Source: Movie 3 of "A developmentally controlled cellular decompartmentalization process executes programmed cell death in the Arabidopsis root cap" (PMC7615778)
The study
The authors use live confocal imaging of fluorescent compartment markers in Arabidopsis thaliana roots to follow what happens inside lateral root cap cells as they undergo developmentally programmed cell death. The most distal of these cells die continuously as part of normal root development.

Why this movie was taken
It is part of the basic description of wild-type cell death. The root tip of a 4-day-old Col-0 seedling, with no death-inducing treatment, carries two markers: NLS-tdTOMATO (magenta), targeted to nuclei, and COX4-mTFP1, targeted to the mitochondrial matrix (called green in the paper; in these frames it appears blue to green-yellow, probably reflecting intensity). Single panel, maximum Z-projection, registered to compensate for root growth. The printed clock runs from 00:00:00 to 00:45:00 over 16 frames, so about 3 min apart if evenly spaced. No scale bar is visible.

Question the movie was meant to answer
Do the mitochondrial and nuclear signals change in distal lateral root cap cells over time, and if so, how and when relative to each other?

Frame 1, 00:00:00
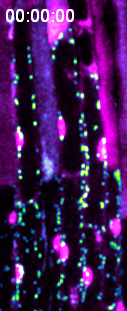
The lateral root cap is a thin sheath of living cells around the root meristem, renewed from the tip and dismantled at its far edge, where the most distal cells die as the tissues beneath begin to elongate. Each mature cell is mostly vacuole, so its cytoplasm, nucleus and mitochondria are confined to a thin layer along the walls and to strands. COX4-mTFP1 is held in the mitochondrial matrix after import, while NLS-tdTOMATO is kept in the nucleus by active import across an intact envelope. Both are therefore tests of compartment integrity: release should turn discrete organelle signals into a diffuse one, and the movie can show which goes first.

Many cells are still intact. Their nuclei are compact and sharply bounded, and their mitochondria are separate puncta, strung along the edges of dark vacuoles or lying against nuclei. Elsewhere, mainly in the half with the longest cells (probably the shootward, older side), several cell-shaped areas are filled with diffuse NLS-tdTOMATO, and one long strip carries a dimmer haze that includes mTFP1. These are probably cells that have already lost compartmentation, with contents mixed after vacuole collapse, although the projection overlays layers and a single time point cannot show their history. The intact neighbours are the ones to follow.

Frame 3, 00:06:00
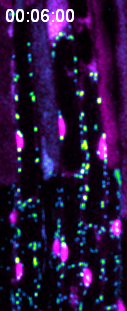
No further cell visibly loses compartmentation in these six minutes. The followed nuclei stay sharply bounded and their mitochondria stay punctate, so tdTOMATO and matrix mTFP1 are still retained.

The intact cells do differ in mitochondrial motility. In the shorter, probably younger cells, mitochondria regroup from one time point to the next, as expected of organelles carried along actin by myosins. In the long cells nearer the dying end, many puncta shift only slightly along the walls. Their slower traffic may mean that transport is running down before death, but a very thin cytoplasm around a large vacuole could also restrict them.

The probable corpses dim, but this says little about their clearance. Diffuse NLS-tdTOMATO falls by roughly 45% in six minutes at nearly the same rate in each corpse measured, whatever its starting brightness. A faint compact nucleus among the younger cells loses about a third over the same time, and the saturated cores of brighter living nuclei shrink. Most of the fall is therefore probably photobleaching across the field. Leakage or proteolysis of released protein may add a little, but the decline cannot show how recently these cells died.

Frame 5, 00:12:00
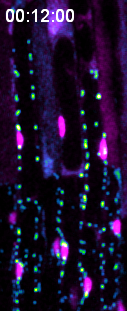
One long distal cell now begins to lose compartmentation, and its mitochondria go before its nucleus or vacuole. At 9 min it still has separate COX4-mTFP1 puncta at both ends, along its side walls and at the nuclear poles. By 12 min these are gone, and a smooth haze containing mTFP1 fills the cytoplasm at its ends. The matrix protein has therefore probably escaped into the cytosol through permeabilised mitochondrial membranes, within one three-minute interval. Quenching or degradation alone would not explain the new haze. Puncta still lining one side probably belong to the neighbouring cell.

The nucleus remains sharply bounded, and its bright area grows slightly while other nuclei fade. NLS-tdTOMATO is therefore not visibly draining yet, although saturation could hide a small leak; slight swelling or flattening of the nucleus may explain the gain. The haze outlines a still-dark lumen, suggesting that the tonoplast still separates vacuole from cytosol. Vacuole collapse is therefore unlikely to have triggered the mitochondrial release.

Equally sluggish neighbours keep their puncta, so slow traffic alone does not mark imminent death.

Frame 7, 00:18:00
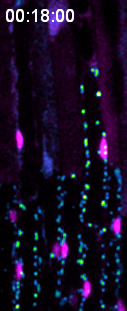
The first dying cell now finishes losing its compartments, in the order mitochondria, nucleus, vacuole. By 15 min its compact nucleus has disappeared and NLS-tdTOMATO lies along the side wall and in the end cytoplasm, around a lumen that is darker but no longer black. The nuclear envelope has therefore probably become leaky, at most about six minutes after matrix release. The lumen has roughly doubled in tdTOMATO signal since 12 min, so some mixing with vacuolar sap may already have begun, although cytoplasm lying over the vacuole in the projection could look the same. By 18 min the outline is lost and a faint, even tdTOMATO haze spans the cell, as expected when the vacuole collapses and its contents mix with the cytosol. Dilution probably accounts for much of the dimming.

A second long cell repeats the first step. Its COX4-mTFP1 puncta remain along both walls at 15 min but are gone by 18 min, replaced by a weak haze along one side, while its nucleus stays compact and its lumen dark. This near-synchronous loss across a whole cell suggests a switch-like trigger. Other long cells keep their mitochondria, so the switch is apparently set cell by cell.

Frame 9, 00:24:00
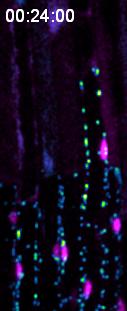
The second dying cell now repeats the step from mitochondria to nucleus. Its compact nucleus was still present at 18 min, after its mitochondrial puncta had gone. By 21 min the nucleus has disappeared, and NLS-tdTOMATO joins the mTFP1 haze along both side walls and around the near end. The nuclear envelope has therefore probably become permeable, again less than about six minutes after matrix release. This repetition supports an ordered sequence, although two cells cannot show that mitochondrial failure causes the nuclear leak.

The tonoplast appears to hold longer here. At 24 min the released proteins still outline a comparatively dark lumen, whereas the first cell lost its outline within three minutes of its nuclear leak being seen. Nuclear release therefore does not need vacuole collapse, and the last step seems more variable in timing.

The remaining long cell keeps its compact nucleus and nearly stationary mitochondria, even beside corpses, while mitochondria in the younger cells continue to regroup. Contact with dead neighbours is thus not immediately lethal.

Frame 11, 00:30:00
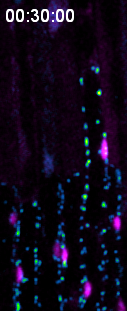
The second dying cell now begins the last step, vacuole collapse. At 27 min its released NLS-tdTOMATO and mTFP1 still trace the side walls and near end around a darker lumen, though more weakly. By 30 min the wall layer near the former nucleus has spread inward as a broader, very faint haze, while farther along the cell the lumen is still dark between two fading outlines. The tonoplast has therefore probably begun to fail, letting the thin cytoplasm mix locally with the much larger vacuole. Photobleaching, leakage or proteolysis may add to the dimming, but would not by themselves explain the broadening.

Both cells thus follow the order mitochondria, nucleus, vacuole. Here the tonoplast outlasted nuclear release by roughly 6 to 12 minutes, against less than about six in the first cell, which supports variable timing for the final step.

The remaining long cell keeps separate, nearly stationary mitochondria and a compact nucleus. In a younger cell, smooth mTFP1 at one end changes shape and partly resolves into puncta, so it is probably crowded or elongated mitochondria rather than matrix release.

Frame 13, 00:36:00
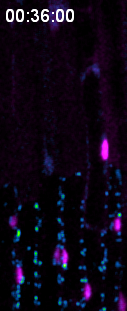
The last intact long cell now takes the first step: its mitochondria release their matrix protein while its nucleus and vacuole still hold. At 33 min its COX4-mTFP1 puncta are still separate, almost stationary and nearly as bright as at 30 min. By 36 min they have gone from both walls, both ends and the nuclear surface together, leaving a weak haze in the end cytoplasm and a thin line along one side. Before that they faded only about as slowly as mitochondria in the younger cells, which again favours abrupt membrane permeabilisation over gradual decline. Dilution through the cytosol probably explains why the haze is so faint.

The nucleus stays compact, and its bright area grows, as the first cell's did at the same stage, so most NLS-tdTOMATO is retained. Faint tdTOMATO along the wall could be an early leak or a small cytosolic pool. The haze still outlines a dark lumen, so the tonoplast is probably intact.

In the second dying cell, by contrast, the last wall outline gives way to a nearly even, very faint haze, so mixing across its vacuole took several minutes. Puncta just across the third cell's shared walls persist in the younger neighbours, so this case supports a trigger confined to one cell.

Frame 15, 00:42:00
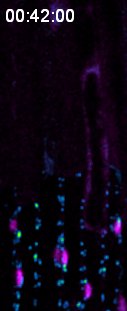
The third dying cell now passes from mitochondrial to nuclear failure. At 39 min its nucleus is still recognisable but has lost much of its NLS-tdTOMATO brightness, while tdTOMATO along the opposite wall has strengthened. By 42 min the compact nucleus is gone, and the protein lines both walls and both ends alongside the faint mTFP1. Because the nucleus had not visibly dimmed at 36 min, most of the escape falls after that. mTFP1 overlaps the fading nucleus at 39 min, so it may be entering, although overlying cytoplasm could look the same.

This partly drained stage suggests escape over minutes. The envelope may be leaking, or nuclear import may have failed as mitochondrial ATP fell; these markers cannot separate the two.

The lumen remains dark, so the tonoplast probably still holds. Mitochondria in most younger cells stay punctate but now change place much less between time points than they did in the first 15 minutes. This could reflect ageing toward the same fate or stress from repeated imaging, so slow traffic is again no sign of immediate death. In the adjacent younger cell, smooth mTFP1 persists at the far end, but puncta and nucleus remain, so general matrix release is not evident.

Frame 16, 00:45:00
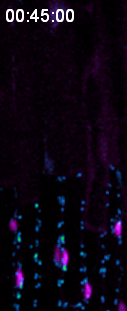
The third dying cell now probably loses its vacuole, completing the sequence. At 42 min its released NLS-tdTOMATO and mTFP1 still lined a dark lumen; by 45 min the bright far-end cap has gone, both wall lines have faded and blurred, and a faint tdTOMATO haze spreads across the cell. Tonoplast failure would let the thin cytoplasm mix into the much larger vacuole, diluting both proteins. A weak outline at the near end suggests incomplete mixing or residue on the wall, and leakage or proteolysis may add to the dimming.

All three followed cells thus lose mitochondria, then nucleus, then vacuole, with about 3 to 15 minutes between matrix release and collapse. The order is consistent, but does not prove that each step causes the next.

The younger cells, now bordering corpses, keep compact nuclei and punctate mitochondria. In the adjacent one, the smooth far-end mTFP1 partly resolves into puncta, further weakening the case for matrix release there.

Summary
The lateral root cap is continually dismantled at its oldest edge, where cells die one by one while younger neighbours remain alive. In this movie, three long distal cells lose their compartments in the same order. COX4-mTFP1 puncta vanish throughout a cell and a faint cytoplasmic haze replaces them, so matrix protein has probably escaped through permeabilised mitochondrial membranes (between 9 and 12, 15 and 18, and 33 and 36 min). NLS-tdTOMATO then leaves the nucleus, which is unrecognisable by 15, 21 and 42 min, and spreads through the cytoplasm around a vacuole that is still darker. Finally this outline gives way to a faint haze, as expected when the tonoplast fails and the thin cytoplasm mixes with vacuolar sap: by 18 min in the first cell, from about 30 to 36 min in the second, and incompletely by 45 min in the third. Cells that were probably already dead at the start fade, but living cells fade too, so much of that loss is probably photobleaching rather than clearance. Younger cells keep compact nuclei and punctate mitochondria to the end, even beside corpses, although their mitochondrial traffic slows.

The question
Yes, both signals change, and the mitochondrial signal changes first. In each followed cell, COX4-mTFP1 turns from puncta to haze while the nucleus is still compact (12, 18 and 36 min). The nucleus is lost at the next time point in two cells (15 and 21 min). In the third it has faded by 39 min and is gone by 42 min. The lag is therefore roughly 3 to 6 min, within the limits of 3-min sampling. The movie answers the order clearly for these three cells, and no nucleus visibly dims when the matrix protein escapes; two even show a larger bright area. It answers the mechanism only partly: saturation could still hide a small early nuclear leak, matrix release is inferred from the haze, vacuole collapse has no marker, and order does not prove causation.

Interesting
1. Mitochondria along a whole cell lose their puncta within one interval, with no earlier dimming evident beyond the slow fade shared with living neighbours. This suggests a switch-like, cell-wide trigger such as a calcium rise or energy collapse. Other work on this tissue reports that calcium and proton rises can trigger the death, with mitochondria breaking down first [PMC11530775]. I am confident of the synchrony at this resolution but not of the trigger here. Imaging every few seconds with calcium, pH, ATP or membrane-potential sensors would test it.

2. The tonoplast outlasts nuclear release by a variable time, apparently longest in the second cell, where mixing also spreads gradually. Vacuole collapse may therefore be controlled separately. My confidence is moderate to low, with three cells and an inferred endpoint. A tonoplast marker and a vacuolar pH reporter, followed in many cells, would settle it.

3. Intact cells survive beside corpses. The third cell lies against a probable corpse from the first frame, and begins dying about 18 min after another neighbour's apparent vacuole collapse. Timing may be set by each cell's age or developmental state rather than by contact. My confidence is moderate, since a delayed signal could act. Laser-killing single cells, or mosaic loss of the death regulator SMB, would test whether neighbours' timing shifts.

